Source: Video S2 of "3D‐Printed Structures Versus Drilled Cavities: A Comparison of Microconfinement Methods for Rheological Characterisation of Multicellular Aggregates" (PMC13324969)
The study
The authors grow multicellular aggregates of the human pancreatic cancer cell line PANC-1, hold them in 3D-printed porous truncated cones or in cavities drilled into PolyHEMA-coated Petri dishes, and measure their stiffness and viscoelasticity by atomic force microscopy.

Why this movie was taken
It shows a living aggregate, four weeks old according to the listed caption, on an uncoated Petri dish, without the non-adhesive PolyHEMA layer and without a cone or cavity. Only PANC-1 cells are present; no drug treatment is mentioned. It is a single-panel greyscale transmitted-light time-lapse with no fluorescent marker described. There are 144 frames; the frame interval, total duration and scale are not given, and no clock or scale bar is visible in the frames supplied.

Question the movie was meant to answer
What happens over time to an unconfined aggregate, and to the cells in and around it, on an uncoated dish?

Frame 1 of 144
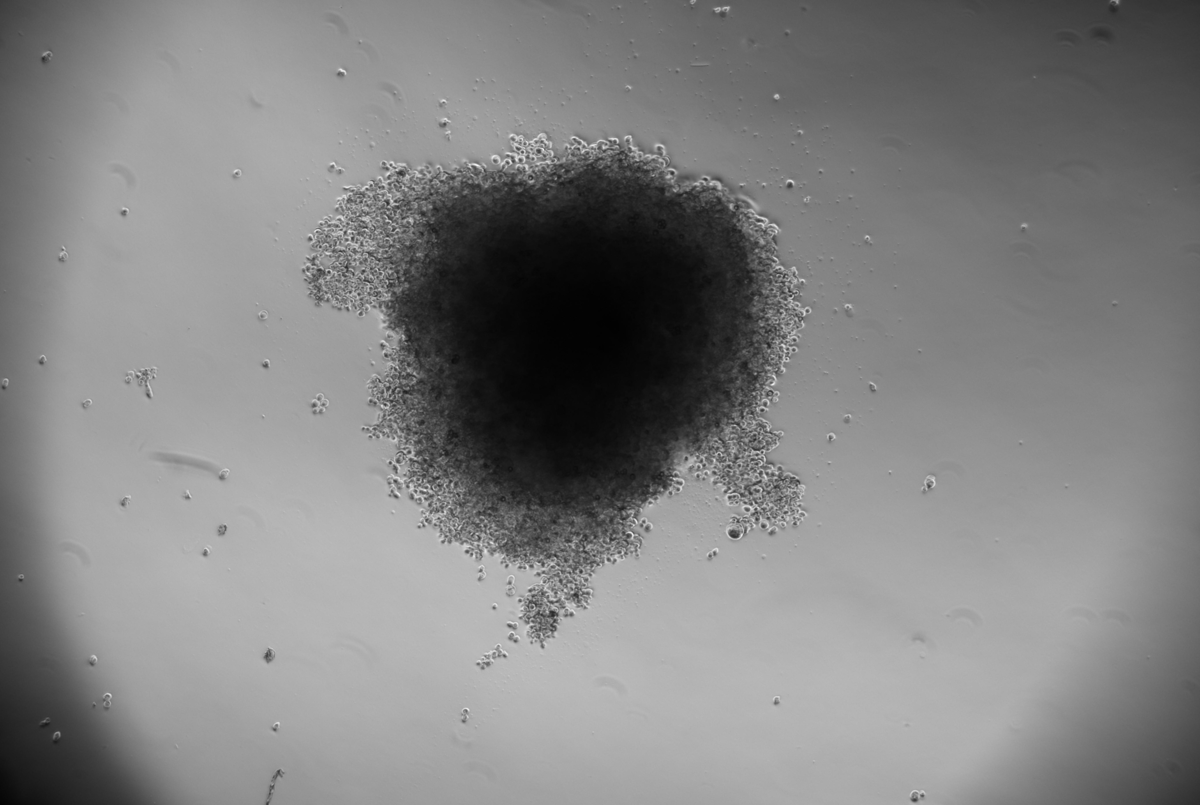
A multicellular aggregate of PANC-1 pancreatic cancer cells has been set on bare culture plastic, where two kinds of adhesion can compete. Cell–cell junctions, deposited matrix and cortical tension normally hold aggregates together. In PANC-1 the junctions are probably the weak partner: other work found no E-cadherin in the line (PMC4756684), and few adherens junctions and no desmosomes in its spheres (PMC6659675). On an uncoated dish, serum and cell-secreted proteins such as fibronectin can adsorb and give integrins something to grip, a hold that PolyHEMA is meant to deny. If substrate adhesion and actin-driven traction win, cells should spread and crawl outward, much as a droplet wets a surface; if cohesion wins, the mass should stay compact. The movie tests which happens.

At this moment the cells show little sign of having engaged the plastic. The core is so thick that it blocks the transmitted light, so its cells cannot be judged; in other large spheroids, poor oxygen and nutrient supply often leaves a quiescent or necrotic centre, but darkness alone does not show that here. Around it, rounded, refractile cells form a looser, uneven fringe with several lobes, which suggests weaker cohesion at the edge, perhaps from shedding or from handling during transfer. Single cells and small clumps scattered over the dish are also round, without clear lamellipodia, so they are either newly settled and not yet spread, or dying; later frames should separate these possibilities.

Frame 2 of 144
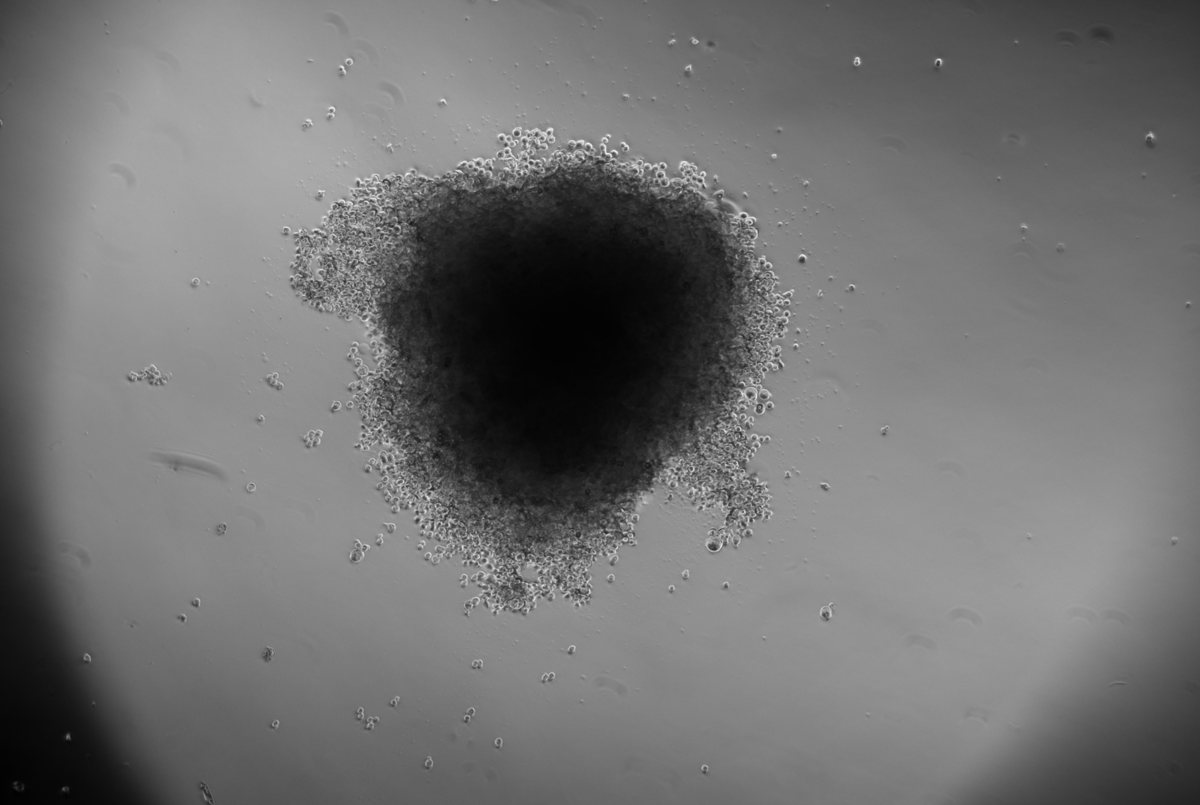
The aggregate is not yet anchored. It has slid sideways and slightly turned or deformed, while a few granular cells lying on the dish kept their places, so this is movement over the plastic rather than a stage shift. Many loose cells also changed position, some by more than a rounded cell would be expected to crawl, although the unknown frame interval limits that argument. Settling or currents in the medium after handling probably carried them; active migration usually comes with polarised, flattened cells, and none are evident.

The dense core travelled largely as one body, so its cell–cell and matrix bonds held. The fringe is weaker: its narrow lower tail has become a shorter, broader lobe with a gap, and more round cells now sit separately along the lower left edge. Loosely bound cells were probably rearranged or shed there. The few stationary cells may already be attached, but without visible spreading, wetting of the dish has not clearly begun.

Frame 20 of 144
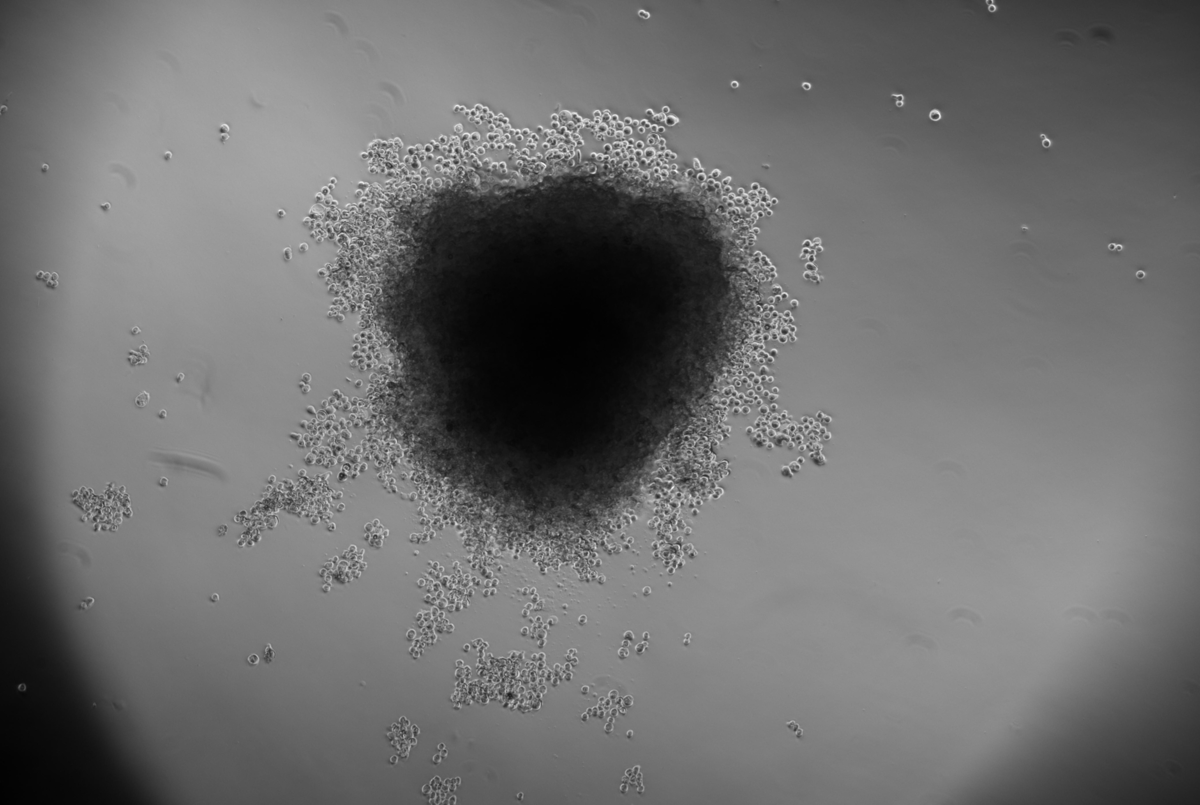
The aggregate is shedding its outer cells while its core stays whole. The dense core keeps its blunt, triangular outline and, after small shifts, nearly the same position, so its internal bonds still hold. The fringe gives way step by step: the left lobe thins as clumps slide down that flank, then a belt of cells pulls away below the lower pole and breaks into separate rafts. Above the core, the rim has opened into a looser layer of individually visible cells.

The rafts carry many cells together, so junctions or shared matrix probably persist within them while their links to the core fail. Escape is strongest downward and to the left, and the cells remain round. Drift under gravity or weak currents therefore explains this better than active wetting, which needs spread cells pulling on the plastic. Two granular bodies to the lower left hold exactly the same spot and shape throughout, so they are probably dead cells or debris stuck to the dish rather than cells that are spreading. Most other scattered cells drift away. Round shape alone does not show whether the shed cells are viable.

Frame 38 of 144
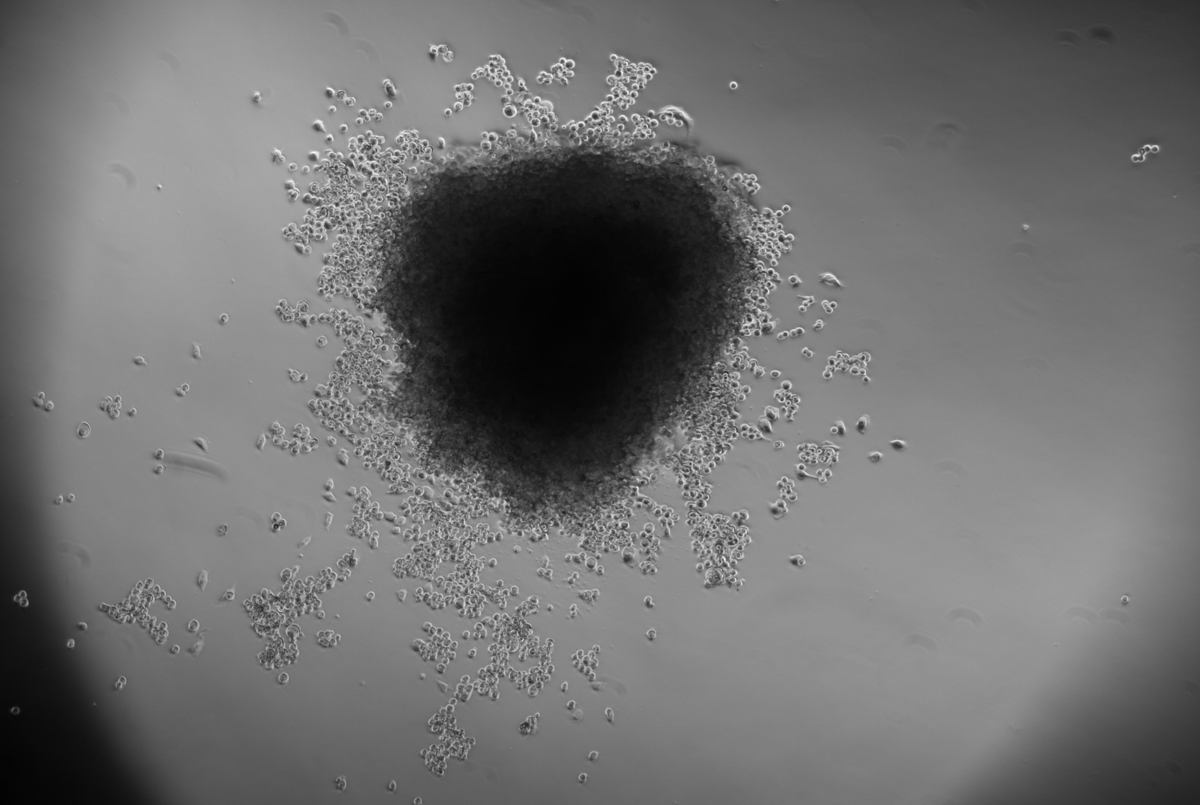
The shed cells are now starting to grip the plastic. Rafts at the lower left drift once more early in the interval, then stay roughly in place while changing shape. By its later part, some single cells on both flanks have become elongated or teardrop-shaped, most clearly right of the core. Integrin adhesions and actin-driven protrusion are the probable cause, though this contrast cannot show either. At least some of these cells are therefore alive. Most others stay round, and a few loose ones still appear or vanish, so attachment is patchy.

The fringe now also loosens on the right and above, where it breaks into chains and small groups. This broader dispersal weakens my emphasis on directional drift: crawling probably now contributes, although drift may have placed many cells. The core shifts slightly but keeps its blunt triangular outline, so internal cohesion still holds. Wetting seems to be starting in individual peripheral cells, without a clear continuous sheet spreading from the aggregate.

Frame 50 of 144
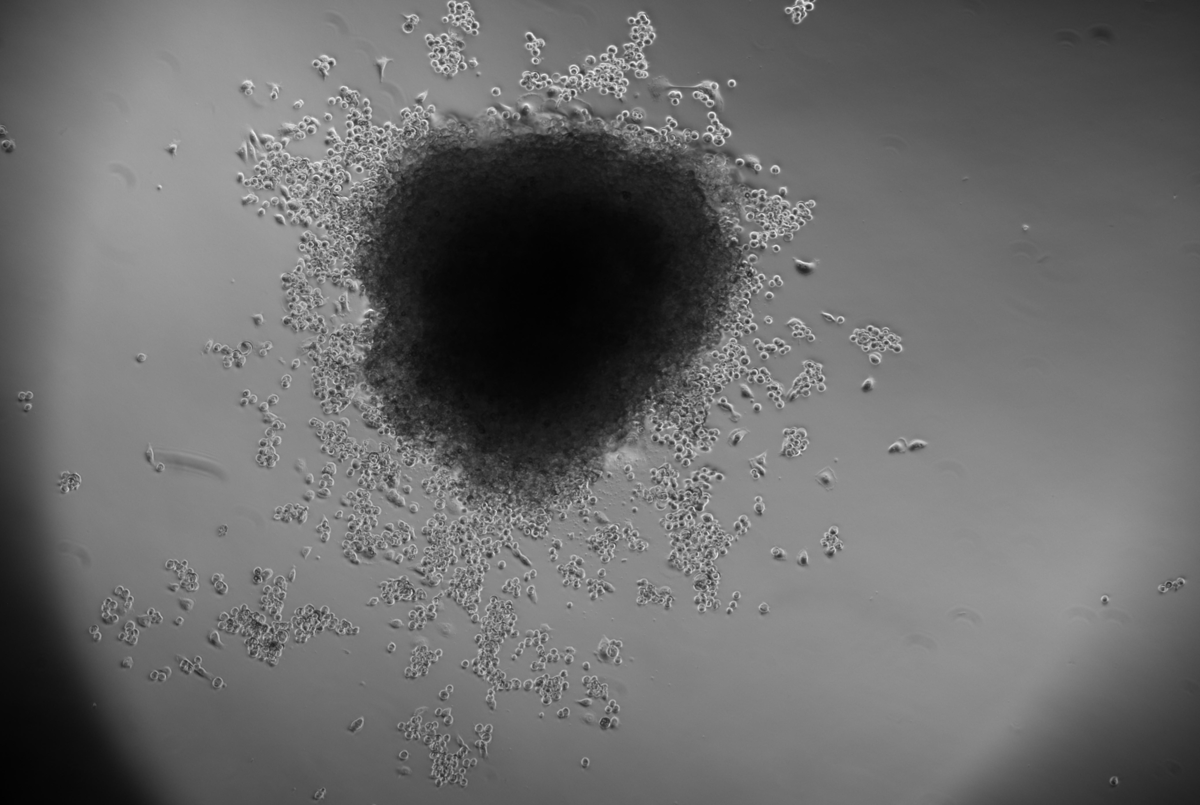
The aggregate keeps dispersing from its surface while its core holds together. Loose cells move outward around much of the core: the left fringe widens, clumps above separate and approach the edge of view, and a raft on the right moves away. The core itself creeps slightly up and left as one body, whereas the lowest raft hardly moves, so part of the gap below comes from the core's own movement. The core is therefore still not firmly anchored.

Substrate spreading is now clear in some shed cells. Just above the core's upper right shoulder, one flattened cell, or two in contact, opens into a broad arc with round cells riding on it; by about frame 48 it is drawn out into fan-like ends joined by a thin, straight strand, as expected if both ends grip the plastic. Right of the core, single tapered cells crawl, and two of them converge and touch. Integrin adhesion and actin protrusion are the probable cause. Most shed cells remain round, however, and a small cluster far to the right travels tens of cell diameters intact, more like drift, so currents still contribute. No continuous sheet has formed: cohesion fails at the rim before the mass wets the plastic.

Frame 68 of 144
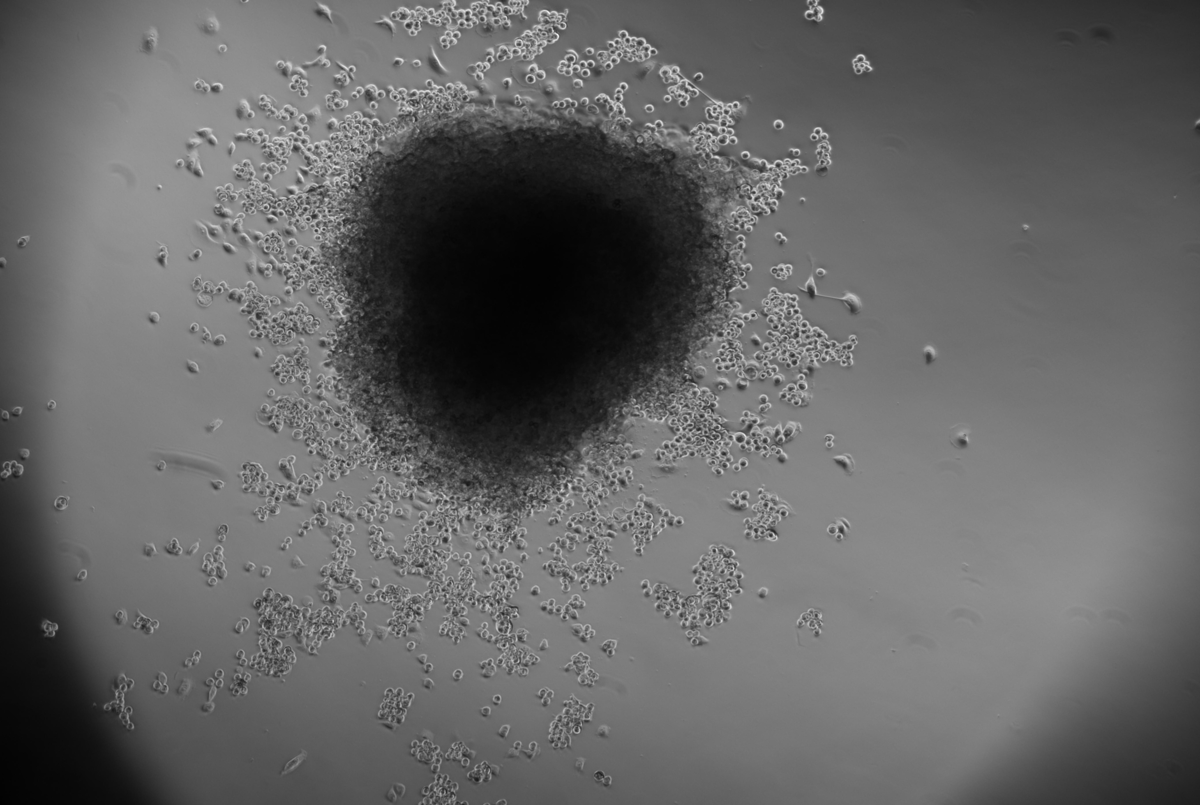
Some of the shed cells now spread fully on the plastic and crawl under their own power. Right of the core, several isolated cells push thin, disc-shaped lamellae out around a domed body between about frames 53 and 62, the clearest sign so far that shed cells are alive and gripping the dish. Two cells that lie side by side beyond the right flank separate and move off in different directions, which a shared current explains poorly. Nearer the core, two of the spread cells draw in to tapered shapes; one then moves outward, trailing a thin, straight process that spans the gap between them by frame 68. It is probably a retraction fibre; no division is visible here. More pointed or drawn-out cells also populate the upper-left front.

Dispersal is not purely outward. The raft I described moving away on the right comes back and joins other fringe cells, so groups can also regather, through renewed contact or drift. Another raft separates below the right flank.

The core creeps left, and its left notch fills as the rim becomes more diffuse. Surface rearrangement or loosening could cause this, but most of the mass remains cohesive. Many shed cells are still round, and no continuous sheet wets the plastic.

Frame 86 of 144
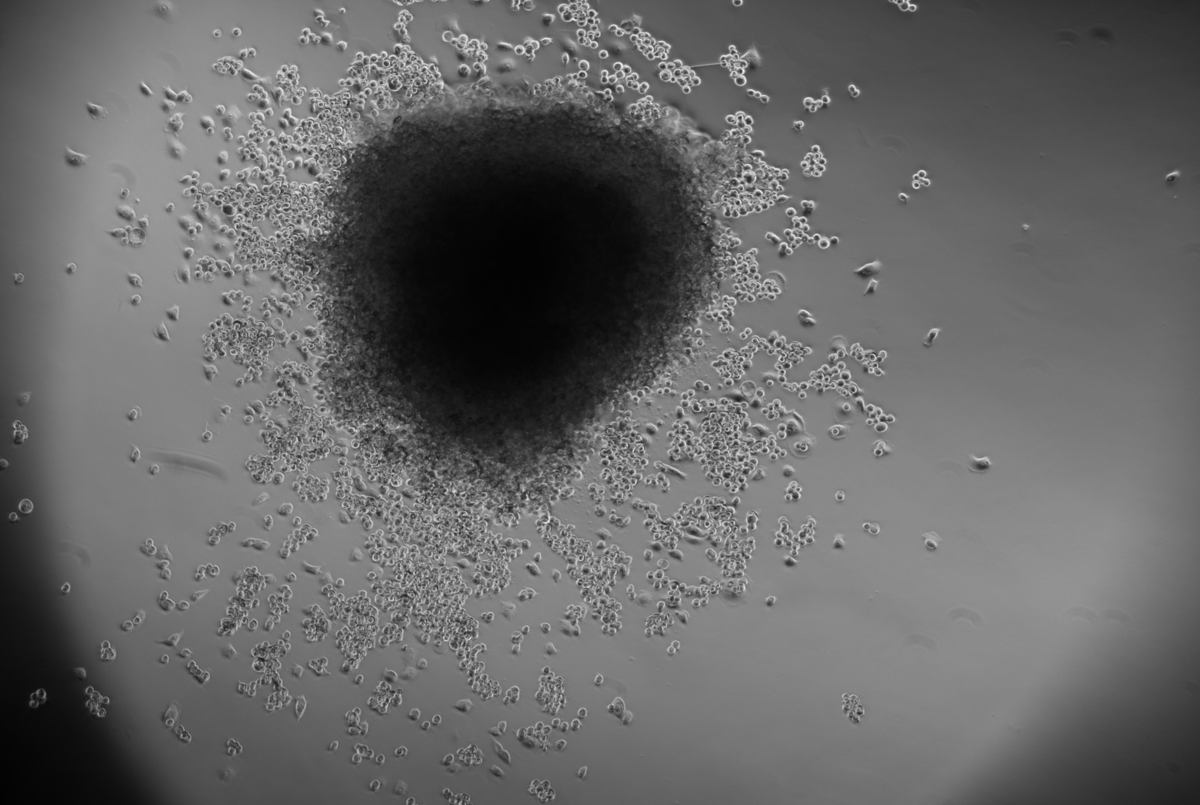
The rim keeps loosening into separate cells, while the core's internal bonds resist. Its breadth is nearly unchanged, so losses are still mainly superficial. The rafts are weakening in turn: the one below the right flank opens and merges into a looser fringe, and the lower-left raft gathers briefly before breaking into smaller groups. Contacts between these cells therefore seem to be remade as well as lost. Below the lower pole, round cells now fill much of the former gap, probably through continued shedding plus regathering.

Patchy attachment is progressing. Pointed cells now lie farther out beyond the upper-left fringe, and two isolated cells to the right stay near their places, one becoming elongated, as expected if integrins hold them and actin reshapes them. The strand I noted on the right is gone, so that link was temporary. The strand between clumps above the core, by contrast, is already present at the start of the interval and holds throughout, latterly with a flattened, fan-shaped cell at its outer end, so both ends are probably anchored. Most cells remain round, however, and the loosely packed fringe is not a spread, wetting sheet.

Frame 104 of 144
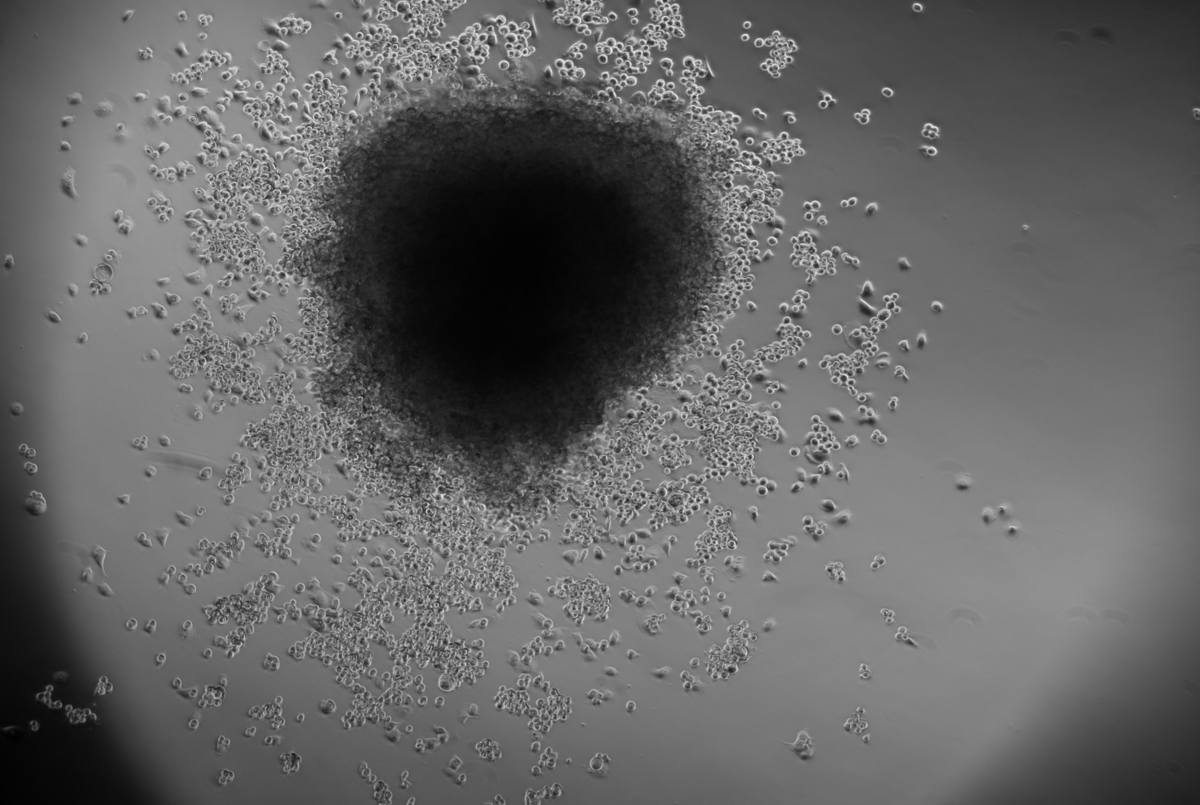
The core is still feeding cells into its fringe, now most clearly along the right flank. A hazy bulge at its upper right shoulder resolves into distinct round cells, and the broken chains there give way to a nearly continuous collar. Outer cells probably peel from the curved side and settle toward the dish as their junctions or matrix fail. The core keeps its breadth and position, so most internal bonds still hold, although a steady width cannot exclude thinning in depth or replacement by division.

Shed cells are not only alive but dividing. Far to the right, a spread cell with a ruffled edge rounds up at about frame 92, pinches into two by frame 94, and both daughters spread again within a few frames while a thin bridge still links them. The elongated isolated cell nearby does the same: it draws in, is round by frame 98 and is two cells by frame 100. Four cells now sit where two had been. Rounding here was therefore the normal release of adhesions for mitosis, not failed attachment, and the daughters regrip quickly. The strand above the core persists for most of the interval and then is gone. The collar is loosely packed rounded cells, not a wetting sheet.

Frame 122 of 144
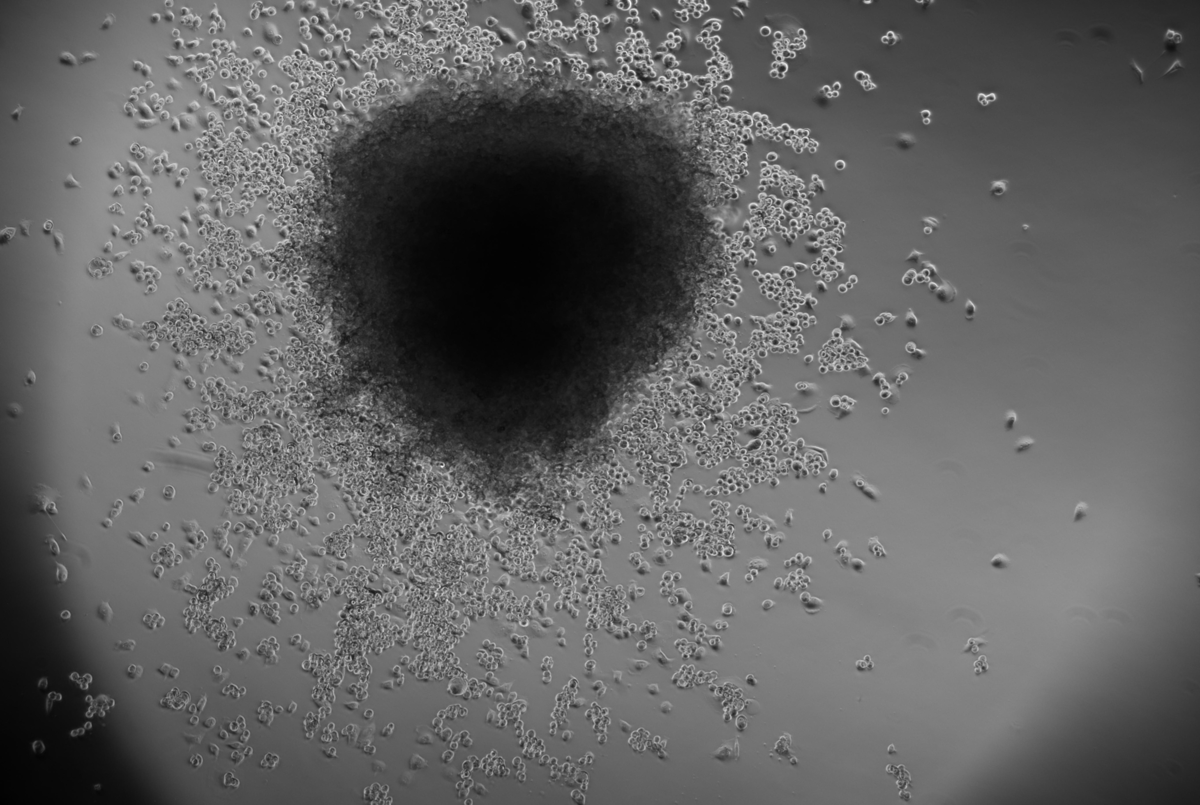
The aggregate keeps releasing cells, and the fringe advances as a loose population rather than a cohesive sheet. On the right, the collar broadens outward and fills with round cells in an open network. Below, the separate rafts partly dissolve into a broader, more even field. The core's lower-left shoulder turns grainier and less distinct, probably as junctions or matrix there loosen, while the rest holds its shape and position.

Far to the right, the four daughters of the two divisions spread apart. They become drawn out or teardrop-shaped, sometimes with a fine trailing process, and head in different directions, which suits individual crawling and not a shared drift. Each division therefore adds two separately moving cells instead of a cohesive pair. Pointed cells also now lie near the upper right and far left edges of view.

In other aggregates, weak cadherin cohesion lets cells leave singly as a "gas-like" film. That could apply here, since PANC-1 spheres have high vimentin, low E-cadherin and few adherens junctions (PMC6659675). Wetting of this kind would not need a continuous sheet, although passive shedding still contributes.

